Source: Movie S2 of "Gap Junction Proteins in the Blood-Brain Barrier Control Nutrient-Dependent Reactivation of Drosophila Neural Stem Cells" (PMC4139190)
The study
The authors work on the brain of young Drosophila larvae, where dormant neural stem cells restart growth and division after the larva feeds. They ask what glial cells of the blood-brain barrier, a sheet of large flat cells enveloping the brain, do in this, and test gap junction proteins (innexins), which can form channels between cells.

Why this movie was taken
It is the mutant to compare with a fed control larva. The larva carries the inx1 mutation ogre-jNL3, affecting the gap junction protein Inx1, and is about 7 h after hatching, raised at 29°C. It is alive, intact and immobilized under a coverslip, so it can still move and shift focus. moody-GAL4 drives both markers in the barrier glia: GCaMP3 (green, brighter when calcium rises) and mCD8-RFP (red, cell membrane). Single panel, one confocal plane, 40× objective, anterior to the left. About 15 min in total, so roughly 4.7 s per frame; 1 s of playback is 70 s. No scale bar. The paper does not identify the bright red branched structures around the brain.

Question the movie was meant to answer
How does the calcium signal behave over time, and across different cells, in barrier glia of an inx1 mutant?

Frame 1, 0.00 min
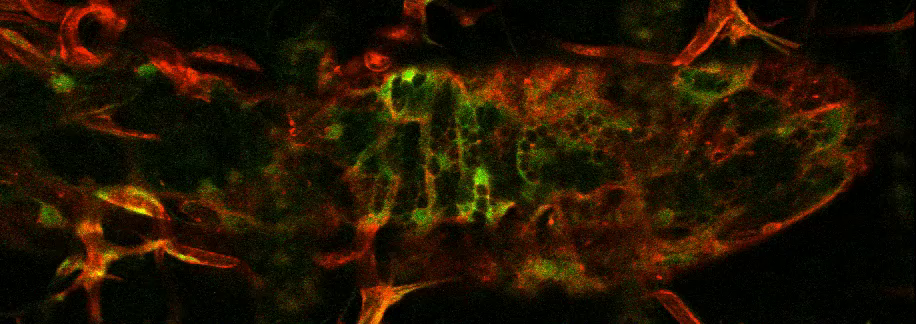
The subperineurial glia are a thin sheet of very large, flat cells enveloping the larval brain and nerve cord. In Drosophila, septate junctions seal this sheet against the hemolymph, while gap junctions can pass ions and small molecules between neighbours. From other work, feeding leads glia to supply insulin-like peptides that wake dormant neural stem cells underneath. Calcium could help time that secretion, and Inx1-containing channels could let many glia act together. This larva carries an inx1 mutation, so the movie asks whether the glia still raise calcium, and whether neighbours do so in step.

The glial envelope is present along what is probably the ventral nerve cord, its membrane marker tracing the margin to the tapered posterior end. Inside, glial membranes surround dark, rounded spaces, probably unlabelled neural cells that do not express moody-GAL4. GCaMP3 is uneven: strongest in small patches on both flanks of the mid-cord, weaker elsewhere, with no sheet-wide elevation. Those patches may have higher calcium, but thicker cytoplasm, more reporter or an oblique cut through a flat cell would look similar. One frame cannot reveal a transient or its coordination; that needs changes in GCaMP3 relative to the membrane marker.

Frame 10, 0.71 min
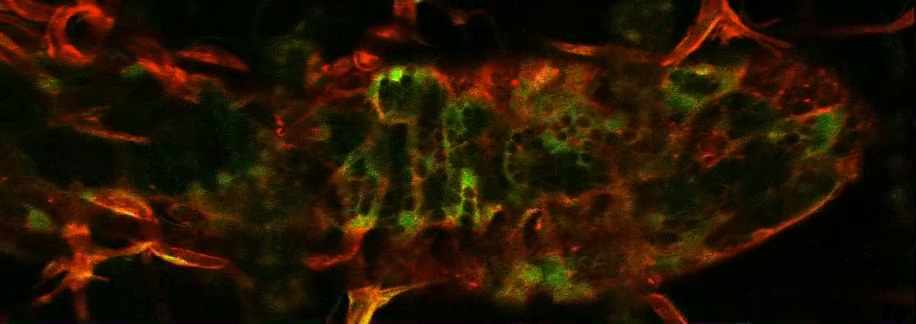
The barrier glia produce a first brief rise in two separate places: by 0.63–0.71 min GCaMP3 strengthens in the membrane-rich glia at the margin beside mid-cord and in a patch directly across the cord on the opposite flank. The mid-cord patches between and anterior to them keep nearly the same brightness, so this is not a sheet-wide rise. A shared signal could trigger the two sites, or a link could run outside this plane; one coincidence cannot tell these apart from chance.

The mid-cord patches are not brief transients. A lasting calcium difference remains possible, but local cytoplasm or reporter amount explains them at least as well. GCaMP3 also becomes somewhat stronger in a patch at the posterior tip and in a spot among the rounded, unlabelled cells behind mid-cord. However, the cord slides anteriorly and the membrane pattern near the tip changes, so some of that glial cytoplasm has probably just moved into the optical plane.

Outside the cord, the branched structure beside the posterior flank flickers up around 0.5 min and is down again by 0.71 min, with its membrane marker steady.

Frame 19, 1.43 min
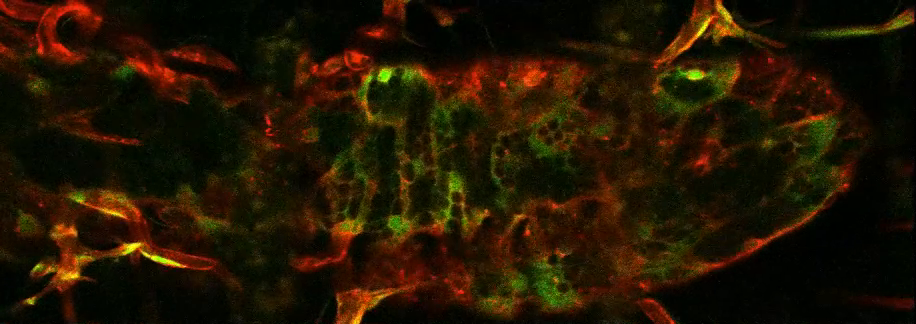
Calcium rises in separate places here, not across the barrier sheet as a whole. The paired rises at the margin and on the opposite flank are over by 0.95 min, so they lasted only about 10–15 s. The opposite-flank patch then rises again and is near a second high at 1.43 min, while the margin glia manage only a weak, short one, so the two sites do not stay linked. On the posterior flank, GCaMP3 strengthens in a small spot beside a dark, unlabelled space, jumping between 0.95 and 1.11 min and still climbing at 1.43 min while its membrane marker rises only slightly. The mid-cord patches barely change. Just anterior to mid-cord, another spot brightens at 0.95 min and has largely faded by 1.11 min, a possible brief transient.

Outside the cord, the unidentified branched structures gain GCaMP3 relative to the membrane marker, while keeping their shapes. The rise is clear near the posterior flank by 1.11 min and by 1.19 min also in the branches on the opposite side, far anterior. This resembles calcium more than drift, but these may not be barrier glia, so their near-simultaneous rise is not evidence of glial coupling.

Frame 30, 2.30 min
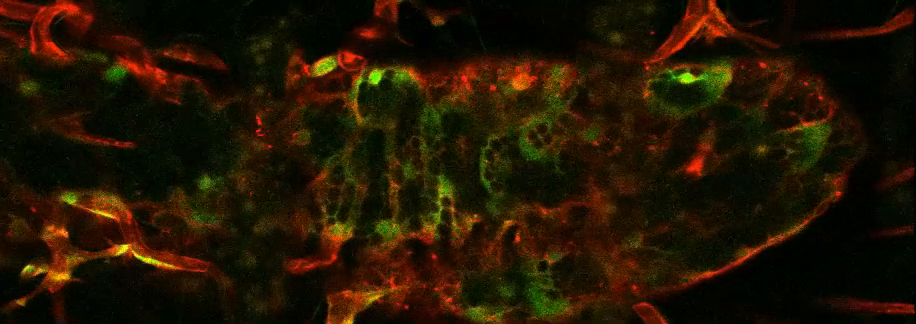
The barrier glia show no shared calcium wave, but two territories now complete or reach a local rise. The posterior-flank patch keeps gaining GCaMP3 to a broad high near 1.8 min, filling more of the patch and still strong at 2.30 min, while its membrane marker stays level or weakens; calcium is therefore a better explanation than a shifting plane. The opposite-flank patch peaks near 1.5 min and is already declining by 2.30 min, so the two follow different schedules. The rim around rounded, unlabelled cells behind mid-cord becomes clearer, where drift may contribute, and the columns at mid-cord stay nearly steady.

A small rounded profile at the cord's anterior margin gains GCaMP3 from about 1.9 min and is brightest around 2.2–2.3 min, while its membrane marker stays level and its neighbours do not follow. It looks like a separate calcium rise, though its identity is unclear.

Outside the cord, the branched structure beside the posterior flank loses most of its GCaMP3 by about 1.8 min while its membrane marker persists, so its rise was probably a transient of well under a minute. The anterior branches dim less and parts stay GCaMP3-rich, so the near-simultaneous rises do not end together.

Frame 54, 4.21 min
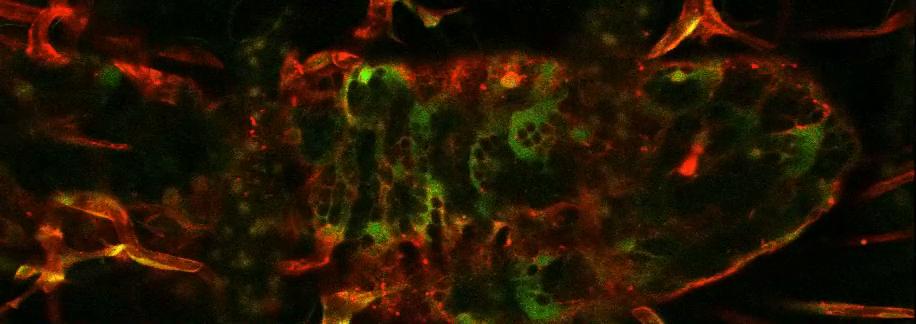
The barrier glia give better evidence for separate, repeated calcium changes. GCaMP3 in the posterior-flank patch, high since about 1.2 min, is still strong at 2.62 min, drops clearly by 2.94 min and then fades slowly, with its outline recognisable, so this was a local rise lasting roughly two minutes. Other territories are much faster. The rounded, membrane-rich profile at the margin beside mid-cord flashes at 3.25 min and again at 4.21 min, each for about 20 s, while its membrane marker stays level. The tip patch brightens for about 20 s around 2.94 min, and the opposite-flank patch shows a weaker rise near 3.0 min. Glial cytoplasm around the rounded, unlabelled cells behind mid-cord becomes somewhat stronger by 2.94 min and stays so. Unsynchronised patches are what weakened glial coupling would predict, but only the control can link this to Inx1 loss.

The small anterior-margin profile loses most of its GCaMP3 by 2.7 min. The unidentified branches beside the posterior flank brighten again near 2.94 and 4.21 min, while the far anterior branches are brighter near 2.62 and 3.57–3.89 min. They probably have repeated, out-of-phase transients.

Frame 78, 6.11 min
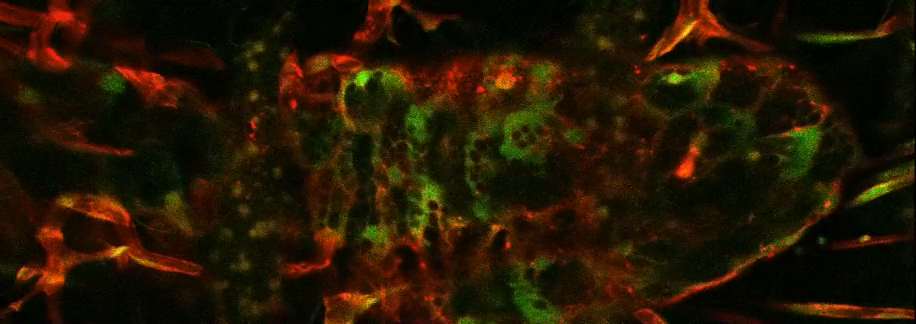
The barrier glia still raise calcium locally, but several territories now repeat. The opposite-flank patch pulses at about 4.44 and 5.56 min, each for about 20 s, with its outline unchanged, so one glial territory can produce a series of rises. The rounded profile at the cord margin beside mid-cord, with the thin rim around it, flashes again: it gains GCaMP3 from about 5.6 min, peaks at 5.79 min and is fading at 6.11 min. The hindmost mid-cord column then joins. From about 5.7 min GCaMP3 climbs in both its patches, by roughly 40% at 6.03 min with little change in membrane marker and before the outlines shift at 6.11 min, so this is probably calcium. The crescent behind mid-cord stays flat.

The posterior-flank patch slowly regains GCaMP3 from about 4.5 min, possibly a second slow rise, and the tip patch is modestly stronger around 5.2 and 6.11 min. At 5.79 min a small profile in front of the cord also brightens; its identity is unknown.

Outside the cord, the unidentified branches keep firing out of phase: the anterior ones and those beside the posterior flank peak around 5.1–5.2 min and fade, whereas those behind the tip rise from about 5.5 min, partly because they move into the plane.

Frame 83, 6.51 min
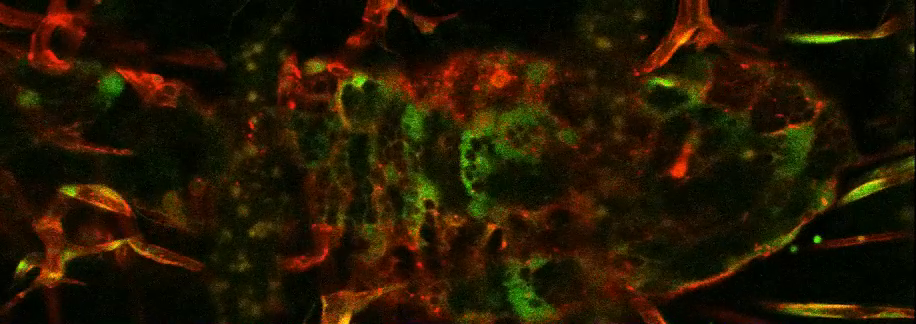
The barrier glia raise calcium in three neighbouring territories, one after another. The hindmost mid-cord column, climbing since about 5.7 min, holds its high at 6.27–6.51 min. The opposite-flank patch rises from about 6.1 min to a peak near 6.35 min. Then the cytoplasm along the anterior side of the cluster of rounded, unlabelled cells strengthens between 6.35 and 6.43 min into a crescent and keeps rising at 6.51 min. At 6.43 min the dark cell outlines look much the same as before, and the crescent's membrane marker changes little, so a calcium rise is more likely than a focus shift. This staggered order could be a slow spread between a few neighbours or separate rises that happen to overlap. It is not a sheet-wide wave: the adjoining cluster is still flat at 6.51 min and the tip patch is weaker. The posterior-flank outlines shift by 6.51 min, so I would not read that patch's shrinkage as falling calcium.

Outside the cord, the unidentified anterior branches dim until 6.35 min, then gain GCaMP3 at several separate points by 6.51 min, keeping their shape. Branches near the tip brighten too, so their transients are not always out of phase.

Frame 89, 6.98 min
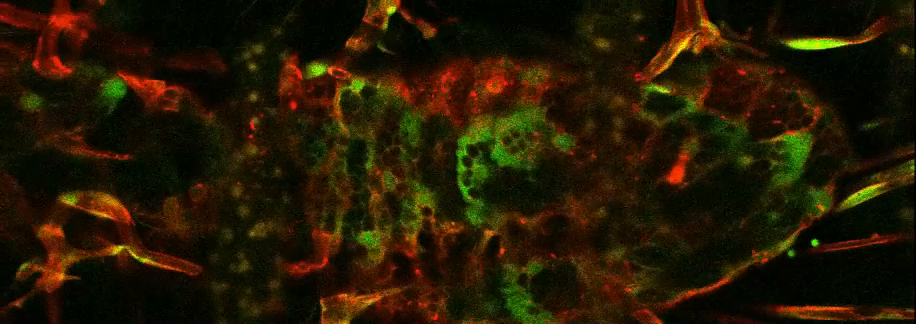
The barrier glia reach their widest overlap so far, with neighbouring and distant patches rising at slightly different times. The crescent behind mid-cord is strongest around 6.7–6.8 min. The adjoining cluster, flat until about 6.5 min, then gains roughly half again in GCaMP3 by 6.98 min, and the patch near the posterior tip reaches its strongest level at 6.98 min. Meanwhile the hindmost mid-cord column fades and the opposite-flank patch declines. The crescent-to-cluster delay is roughly 20 s, which would fit a signal passing to the next territory as well as a shared trigger. The rises still leave much of the sheet out, so this is no shared wave. The animal moves in this interval, but the tip patch's outline and bright membrane edge stay recognisable. The membrane-rich territory across that edge stays GCaMP3-poor, so the edge may be a cell boundary, although the neighbour could simply contain less reporter.

The small rounded profile at the cord's anterior margin fires again, peaking near 6.9 min, about 4.7 min after its first rise.

Outside the cord, one lower anterior branch peaks around 6.67–6.83 min and fades as the branch beside the posterior flank brightens.

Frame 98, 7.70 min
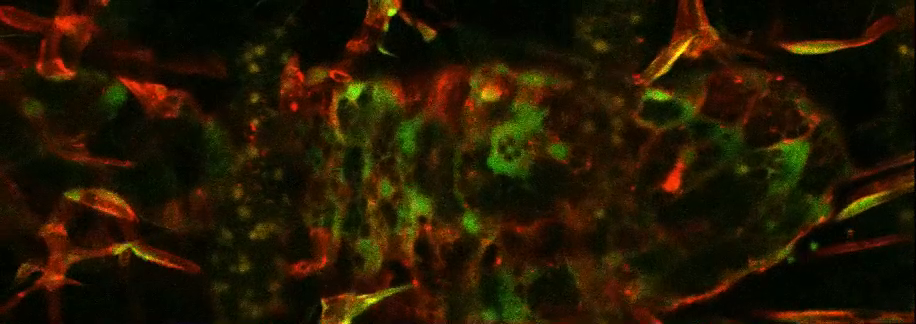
The glia around the rounded, unlabelled cells behind mid-cord behave as two territories. The anterior crescent loses GCaMP3 within about 15–20 s, leaving a thin rim by 7.22–7.30 min that then fades slowly, while the adjoining GCaMP3-rich cytoplasm of the cluster holds its level up to a sharp edge. A small spot at the crescent's lateral end also persists. Nearby cell outlines barely move during the drop and the membrane marker weakens only slightly, so calcium has probably fallen in one glial territory and not the next.

The tip patch declines part of the way after 7.06 min but stays above its earlier level. At the cord margin, the rounded, membrane-rich profile gains GCaMP3 again at 7.62–7.70 min. The hindmost mid-cord column also strengthens from about 7.5 min, in both its patches; outlines shift at 7.70 min, but the membrane marker hardly changes, so a second calcium rise is likely.

The small profile at the anterior margin has lost most of its GCaMP3 by 7.62 min. Outside the cord, a spindle-shaped body on the posterior-flank side, level with the tip, also dims by 7.62 min while keeping its membrane outline, and a branch beside mid-cord brightens from 7.46 min, so these structures remain unsynchronised.

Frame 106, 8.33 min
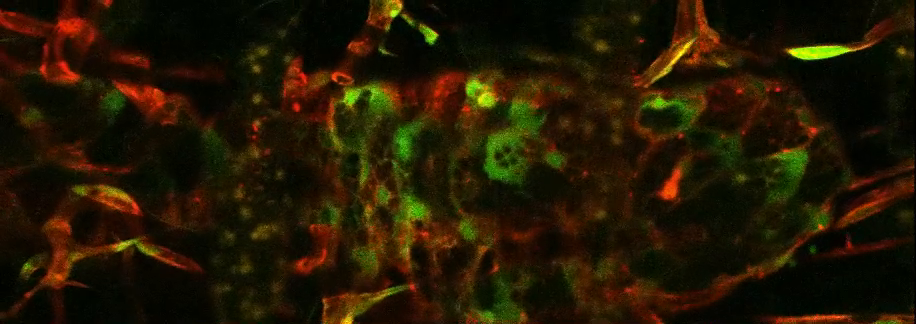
The barrier glia raise calcium again in the hindmost mid-cord column. Its two patches, on opposite sides of the midline, climb together to a high near 7.94–8.02 min, with much smaller changes in membrane marker, and stay raised at 8.33 min. They also rose together about one and a half minutes earlier, so they probably belong to one territory or two well-linked ones.

Two sites along one flank change as well. At the margin beside mid-cord, the rounded, membrane-rich profile stays GCaMP3-rich, and by 8.25 min a spot on its anterior side brightens too, so its rise no longer looks solitary. In the posterior-flank patch, GCaMP3 strengthens around the dark, unlabelled space at 8.25–8.33 min, while the membrane-rich territory just behind it stays GCaMP3-poor. Cell outlines shift then, so focus could contribute. The cluster glia and tip patch hold nearly steady and the crescent stays low, which does not suggest a wave.

Outside the cord, the spindle-shaped body beside the tip regains GCaMP3 from about 8.10 min, becoming strongest at 8.33 min with its shape unchanged. A branch on the opposite side behind the tip has faded by then, and the lower anterior branches brighten around 7.94 min, then dim.

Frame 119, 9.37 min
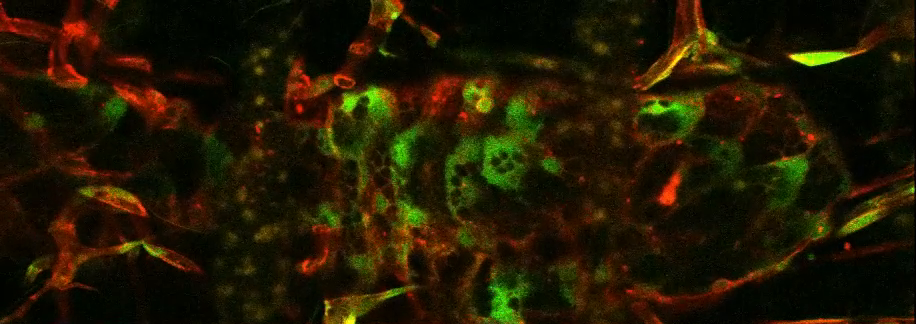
The barrier glia raise calcium again in the crescent anterior to the cluster of rounded, unlabelled cells, about two minutes after its first rise. GCaMP3 returns there by 8.65 min and keeps building, while the adjoining cluster glia stay nearly level, so the same patch produces repeated rises without its neighbour.

The opposite-flank patch fires again too: it strengthens from about 8.9 min, is clearly brighter by 9.05 min and is brightest at 9.37 min, its strongest rise so far. The hindmost mid-cord column stays high throughout, with a further high around 9.05–9.13 min, and the posterior-flank patch keeps gaining. Thus column, opposite flank and crescent, all in the same part of the cord, are raised together at 9.1–9.4 min, although they began minutes apart. Some local coordination is possible. The tip patch holds, and the rounded, membrane-rich profile at the margin loses much of its GCaMP3 by 8.73 min and recovers only partly, so no wave crosses the sheet.

Outside the cord, an unidentified branch behind the tip brightens by 8.73 min and stays bright, as does a spot beside the posterior flank.

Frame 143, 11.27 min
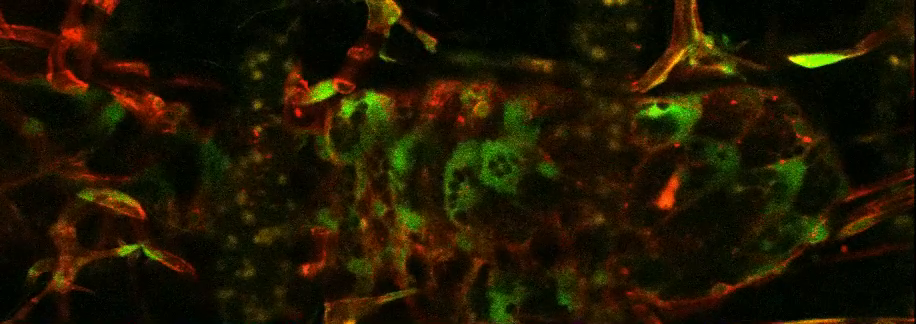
The barrier glia lower and hold calcium patch by patch, though two territories now fall together. The opposite-flank patch that peaked at 9.37 min has already lost much of its GCaMP3 by 9.68 min, and over the same half-minute the hindmost mid-cord column drops by about a quarter while its membrane marker hardly changes. A shared local signal could end both rises, or their timing could be chance. The crescent behind mid-cord does not follow to the end: after a small dip it has stayed GCaMP3-rich since 8.65 min, far longer than its first rise. The cluster and tip patch dim gradually as the membrane marker weakens too, which could be focus or bleaching. The rounded, membrane-rich margin profile fades further after about 10.0 min.

The sharpest event is in the small rounded profile at the anterior margin, which fires a third time, about four minutes after its second. It strengthens by 10.63 min, peaks around 10.9 min and is falling by 11.27 min, while the glial patch beside it barely changes. Such spacing suggests its own slow rhythm.

Outside the cord, the lower anterior branches pulse together near 10.0 and 11.0 min, and the branch behind the tip loses its GCaMP3 from about 10.3 min.

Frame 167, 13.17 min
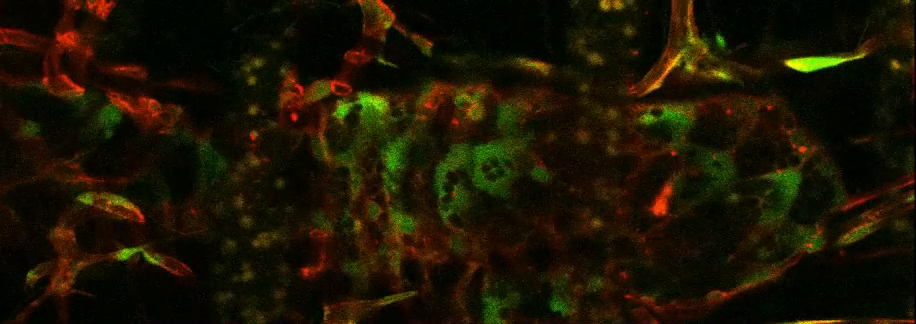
The barrier glia stay largely quiet, and the clearest change is a slow decline in one place. The posterior-flank patch keeps its GCaMP3 until about 11.59 min, is weaker by 11.90 min and ends lower still, while the tip patch holds nearly steady. The cord shifts at 11.90 and 13.17 min, but the patch remains weaker between those shifts while its dark space stays recognisable. A local calcium fall is therefore likely, with focus contributing to the last step.

The crescent behind mid-cord remains GCaMP3-rich, now for about four and a half minutes, so calcium there looks more like a sustained plateau than a brief transient. Its edge with the cluster blurs at 13.17 min, probably because the plane shifts rather than because calcium crosses it.

Outside the cord, the small profile at the anterior end of mid-cord finishes its fall by about 11.90 min. A small tip on the branches beside the posterior flank brightens from 12.22 min and stays bright, without the posterior-flank glia following.

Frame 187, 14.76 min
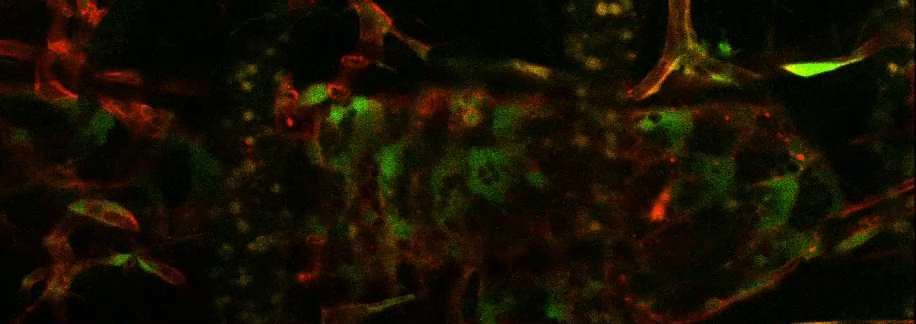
The barrier glia end the long calcium plateau in the crescent behind mid-cord, and the fall is local. GCaMP3 there weakens from about 13.4 min and is low by 14.5 min, a slower decline than the crescent's first fall. Both markers dim across the whole field in this interval, so only changes beyond that count: relative to membrane, the crescent clearly loses GCaMP3 while the cluster hardly does and keeps its outline around the unlabelled cells. This supports two territories with different calcium histories.

The posterior-flank patch does the reverse for a short time: GCaMP3 rises from about 13.6 min, peaks near 13.97 min and is back down by 14.6 min, with its dark space recognisable and its membrane marker nearly level. The tip patch shows only a slight rise around 14.3–14.4 min. This is not a sheet-wide fall.

At the anterior margin, the small rounded profile fires a fourth time, peaking near 14.5–14.6 min and beginning to fall by 14.76 min, again without nearby glia clearly following.

Across nearly 15 minutes, this mutant's glia can still change calcium, but no sheet-wide wave is visible in this plane. Reduced coupling would fit that pattern; linking it to Inx1 loss requires the fed control.

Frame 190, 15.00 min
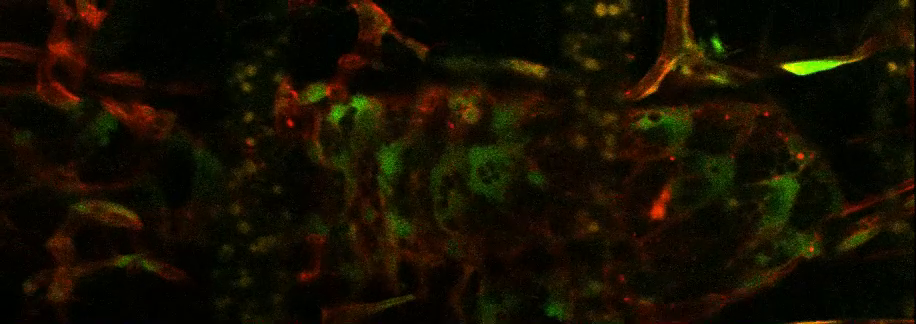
The barrier glia hold their separate calcium levels through these last 14 s. The posterior-flank and tip patches stay GCaMP3-rich, with outlines intact, and the crescent behind mid-cord stays low beside the brighter cluster, so its plateau does not restart. The interval is too short to show a slow change, and both markers are dimming, but no late sheet-wide rise begins.

The small changes are outside the main sheet. The small rounded profile at the anterior margin keeps losing GCaMP3 and is clearly dimmer by 14.92–15.00 min, so its latest rise lasted well under a minute. The lower anterior branch also loses GCaMP3, mostly by 14.92 min, while its membrane outline persists, so calcium there is probably falling. A small GCaMP3-rich body near the posterior-flank branches becomes longer and narrower, which suggests movement or a tilt through the plane more than a calcium change.

The recording therefore ends with the glia still at different levels patch by patch and no coordinated oscillation visible in this plane.

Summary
The blood-brain barrier glia form a thin sheet around the nerve cord. Gap junctions can carry small messengers between them, so neighbours could share calcium changes. In this inx1 mutant, calcium changed patch by patch, and several patches rose repeatedly. The posterior-flank patch rose sharply by 1.11 min, fell by 2.94 min, and later had a longer rise and a short one at 13.97 min. A margin profile beside mid-cord flashed for about 10–35 s at 0.71, 3.25, 4.21 and 5.79 min, among others. The opposite-flank patch pulsed at 0.71, 1.5, 4.44, 5.56, 6.35 and 9.37 min. Around 6–7 min the hindmost mid-cord column, opposite flank, crescent, cluster and tip rose in turn, each with its own peak. The crescent fell by 7.22 min, rose again by 8.65 min and stayed high until about 13.4 min, while the cluster, raised since 6.98 min, did not follow its fall. Neighbours sometimes overlapped, most at 9.1–9.4 min, but no rise took in the whole sheet. Movement and the late dimming of both markers make small or slow changes uncertain.

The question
The movie answers partly. Mutant barrier glia can still change calcium, with rises lasting from about 10 s to several minutes, but mostly in separate patches. The clearest evidence is the crescent and cluster: both are GCaMP3-rich at 6.98 min, then by 7.22 min only the crescent has fallen. In the fed control of the same study nearly the whole imaged sheet brightens and dims together (mean correlation between small areas about 0.8). Here it is about 0.2, no higher than drift and fading give the membrane marker. Limited local coordination is not excluded: the column's two patches moved together, and column and opposite flank fell together at 9.4–9.7 min. One shifting plane cannot exclude waves elsewhere or define every cell boundary. Reduced coupling fits, but one mutant and one control cannot prove that Inx1 loss caused it; that needs more larvae and rescue.

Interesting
1. The crescent produced a short rise and then a roughly five-minute plateau beside a steadier neighbour. One territory may switch between calcium release and sustained entry. I am moderately confident in the pattern, not the mechanism. Single-cell labelling with volumetric imaging, then knockdown of IP3 receptor or store-operated entry, would test it.

2. Rounded dark spaces lie inside GCaMP3-rich glial cytoplasm (4.21, 6.98 and 11.27 min). I called them unlabelled neural cells, but some could be vacuoles or lipid droplets, perhaps reflecting stressed or lipid-storing glia. Confidence is low; nuclear, neuronal and lipid stains would distinguish these.

3. Separate structures seem to keep separate clocks. A small rounded profile at the anterior margin fired at 2.2, 6.9, 10.9 and 14.5 min, about every four minutes, while the lower anterior branches pulsed roughly every 1.1 min from 6.7 min, often together. Loss of coupling could leave cells with their own rhythms, but neither structure is identified as barrier glia. Confidence is moderate for the timing, low for the cause. Cell-type markers and the same counts in the control would test it.

